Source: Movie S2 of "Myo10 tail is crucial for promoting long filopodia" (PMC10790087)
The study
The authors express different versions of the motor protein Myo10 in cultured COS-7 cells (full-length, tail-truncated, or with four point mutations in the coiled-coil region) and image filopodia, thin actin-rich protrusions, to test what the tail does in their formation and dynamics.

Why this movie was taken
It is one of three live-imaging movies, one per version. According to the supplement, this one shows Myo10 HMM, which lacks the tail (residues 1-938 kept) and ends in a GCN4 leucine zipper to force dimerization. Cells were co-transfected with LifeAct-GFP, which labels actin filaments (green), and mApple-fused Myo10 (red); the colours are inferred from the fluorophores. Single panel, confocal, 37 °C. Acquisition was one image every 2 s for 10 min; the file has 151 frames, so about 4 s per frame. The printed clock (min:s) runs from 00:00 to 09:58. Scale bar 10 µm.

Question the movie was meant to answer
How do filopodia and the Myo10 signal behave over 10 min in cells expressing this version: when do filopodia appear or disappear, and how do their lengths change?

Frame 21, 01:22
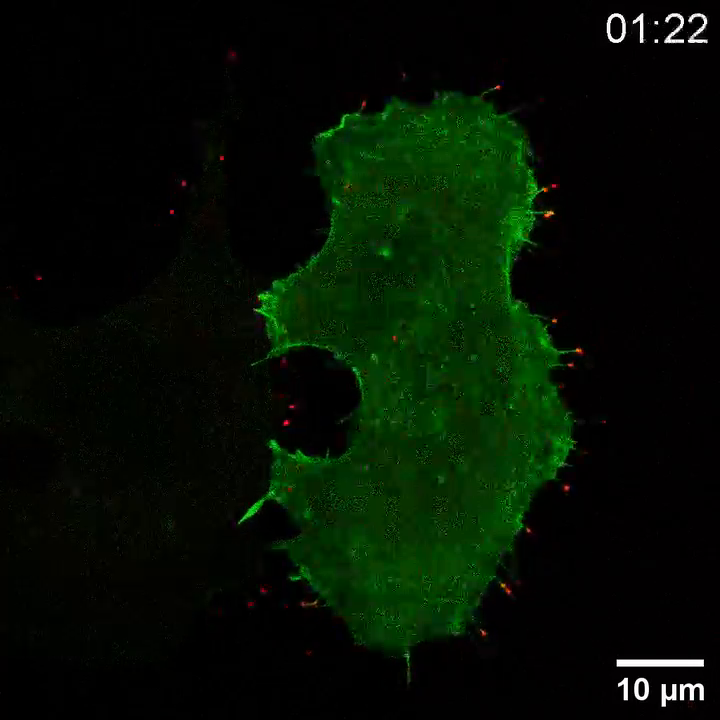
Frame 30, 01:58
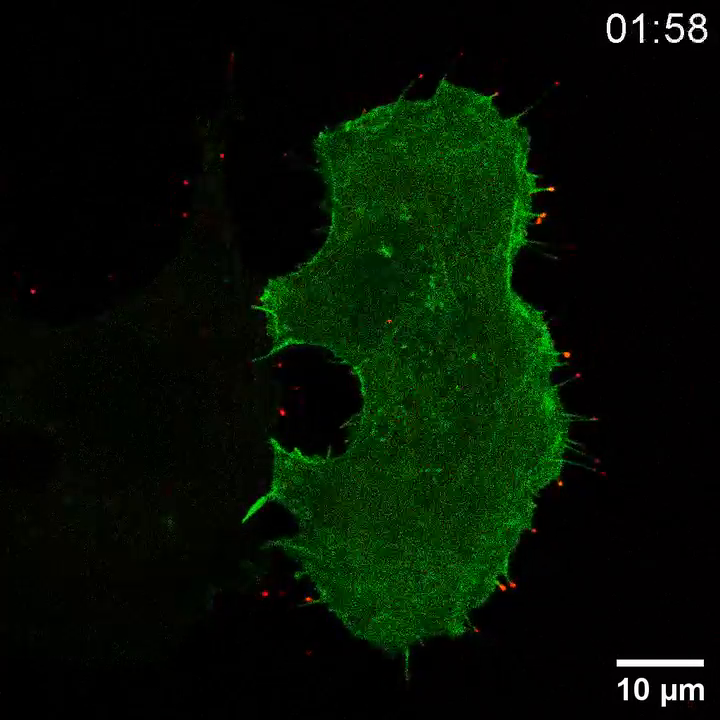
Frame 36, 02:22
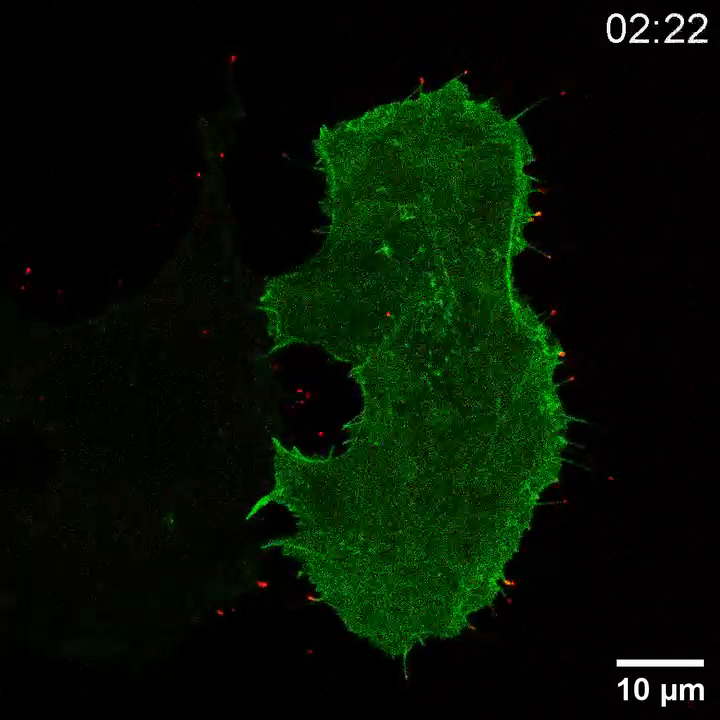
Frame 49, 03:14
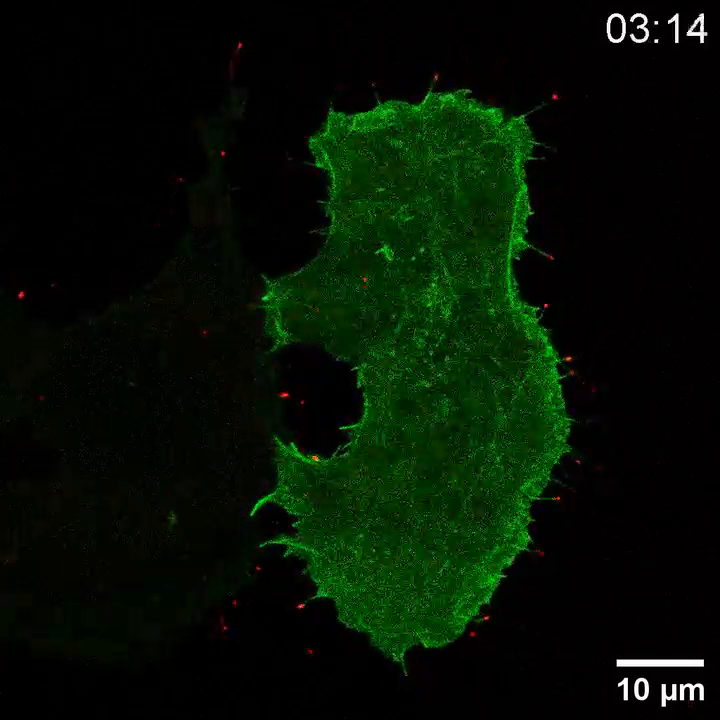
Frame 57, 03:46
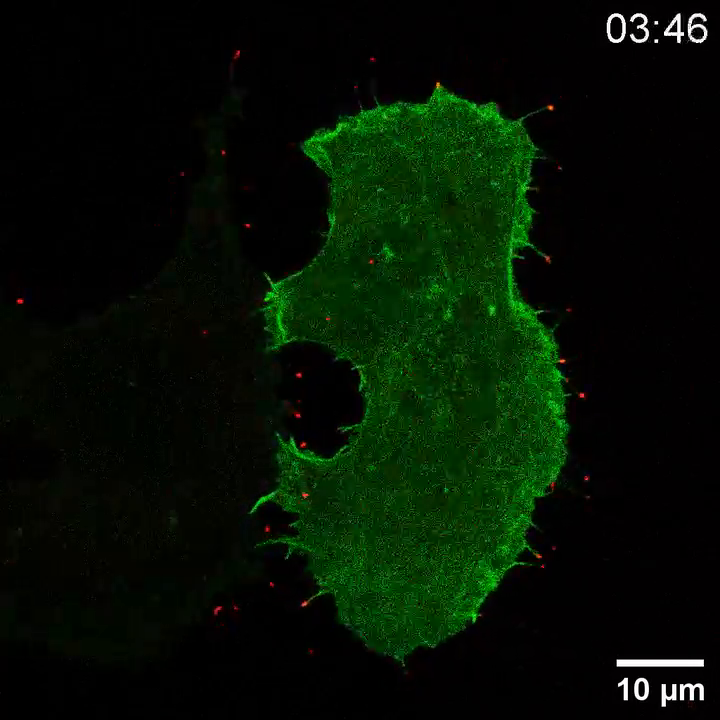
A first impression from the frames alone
One Myo10 HMM spot over the cell body seems to travel about 24 µm, too far for the tip of one fixed filopodium. The notes treat the bursts and reversals of this spot one interval at a time and favour a sweeping dorsal filopodium. Linked across the contact sheets, a single spot can be followed from near the gap at 01:10, past the middle of the upper body at 04:22, to just below the top edge by 07:10. I estimate a net path of about 24 µm at roughly 4 µm/min. Even before the uncertain fast step at 06:02-06:18, it covers about 13-14 µm (01:10 to 05:10). The longest filopodia at the edge reach 6-7 µm, so a tip pivoting on a fixed base could not cover this distance. Inference: either the filopodium base itself slides across the cortex, or the spot is something else, such as motor on a vesicle, an aggregate, or a shed tip carried on the surface. The native cargo-binding tail is absent, so directed transport would be unexpected. Identity through 06:02-06:18 is not certain.

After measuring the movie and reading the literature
A Myo10 spot wanders far over one cell
In one cell, one bright dot of tail-less myosin 10 moved about 15 micrometres across the cell body in five minutes, slightly farther than one filopodium on a fixed base is likely to take it, but the longer 24 micrometre path depends on an unresolved jump and what the dot is remains untested.

The first reader proposed that one Myo10 HMM spot crosses about 24 µm of the cell body, too far for the tip of one fixed filopodium. Tracking every frame supports a shorter version, for 1 spot in 1 cell.

What fails comes first. The 24 µm path relies on a break: at frame 94 only a faint residue is left at the old place, and at frame 95 a spot appears 6.6 µm away. No other interval in the track has a step above 1.9 µm. No second spot was detected in the upper body in frames 85-112, so identity is plausible, but unproven. Nor could an actin shaft be shown: an apparent one disappeared with a control at the same positions and other times. The decisive tests, a z-stack and organelle markers, cannot be run on this file.

What holds: from frame 14 to 93 a single compact spot moves 15.1 µm net in 316 s, in bursts of 1-3 µm separated by pauses, with one clear reversal. Steps of the same size in random directions never reached this in 20,000 trials. The actin pattern beside the path stays still to about 0.16 µm per interval, so the cell does not carry the spot.

A fixed base is excluded only narrowly. Frames 14-93 fit in a circle of radius 7.54 µm, and the longest tip at the right edge lies 6.5 µm from the body. Such a filopodium would need a base at one exact centre and a tip in focus throughout: unlikely, but possible. If the jump is the same spot, the radius becomes 12.5 µm and a fixed base is ruled out.

The spot has the peak brightness of edge tips and nearly the mean speed reported for HMM tips (72 against 65 nm/s), but it is somewhat smaller and dimmer in total. I favour a filopodial tip whose base relocates (about 45%), by inference. A vesicle, lysosome or aggregate remains a serious rival (about 35%).

It does not repeat: 0 of 2 other movies. Inner spots moved at most 2.5 µm in the full-length cell, and no lasting inner spots were found in the mutant cell. One cell per construct is no evidence about the tail.

The paper does not report this; it leaves dorsal filopodia out of the length and number analysis and measures tips along their own paths. The nearest opened work describes lateral movement of Myo10 at the cell edge followed by multi-cycle elongation; in the cell body, single Myo10 molecules diffuse. What remains new is one long path over one cell body, probably an unusual example of known behaviours.

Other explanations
(1) Vesicle, lysosome with mApple, motor aggregate, transfection particle or surface fragment, about 35%. FOR: round, no shaft, steady brightness in one plane, smaller than tips; the jump would be 0.8-1.7 µm/s, an organelle-like speed (inference). AGAINST: peak brightness and mean speed match tips; more such spots would be expected. No marker, so not testable here.
(2) One filopodium on a fixed base, about 12%. FOR: needs 7.54 µm, only about 1 µm more than the longest right-edge tip; filopodia sweep. AGAINST: base at one exact centre and a tip that stays in focus while sweeping nearly end to end; excluded if the jump is the same spot (12.5 µm).
(3) Several spots linked in error, about 8% for frames 14-93, about 40% for the frame 93-95 link.
(4) Drift, cell movement or cortical flow: excluded for frames 26-106. Noise: excluded. Compression makes positions uncertain by a few pixels.

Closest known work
Nearest: PMC5651867 (opened): Myo10 puncta move laterally along the leading edge, then multi-cycle elongation with changed direction. Differs: at the edge, full-length. Left as new: one HMM spot going 15 µm over the cell body.
PMC5077179 (opened): single Myo10 molecules in the cell body diffuse; directed motion is seen only in or within about 2-3 µm of filopodia. Differs: single molecules, basal TIRF.
PMC8960877 (opened): filopodia sweep and rotate about their anchor; lateral sliding is corrected for. Differs: no Myo10 tip path over the cell body in the passages read.
PMC7296148 (opened): lateral drift of actin bundles at the cell edge.
PMC11527427 (opened): Myo10 increases dorsal filopodia (citing Bohil 2006); puncta re-extend or return to the cell body. No long cell-body path in the passages read.
PMC5346999 (opened): motor stepping in vitro and on demembranated filopodia; a different phenomenon.
Bohil 2006, Tokuo 2007 and Watanabe 2010 were not returned by the searches and were not opened.

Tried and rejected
Cell drift or cortical flow: rejected by cross-correlation of LifeAct windows. Random walk of the same steps: rejected. LifeAct shaft search: looked positive against random positions (0.53 vs 0.25) but vanished against the same positions at other times, so no shaft is claimed. The 24 µm path as an established fact: rejected because of the 6.6 µm gap at frames 93-95. A firm exclusion of a fixed base: rejected, the margin is about 1 µm. First flow attempt failed on a software argument and was replaced. The generic tracker started at frame 21 and broke this track at frame 88 (13.5 µm extent), so its extents are lower bounds.

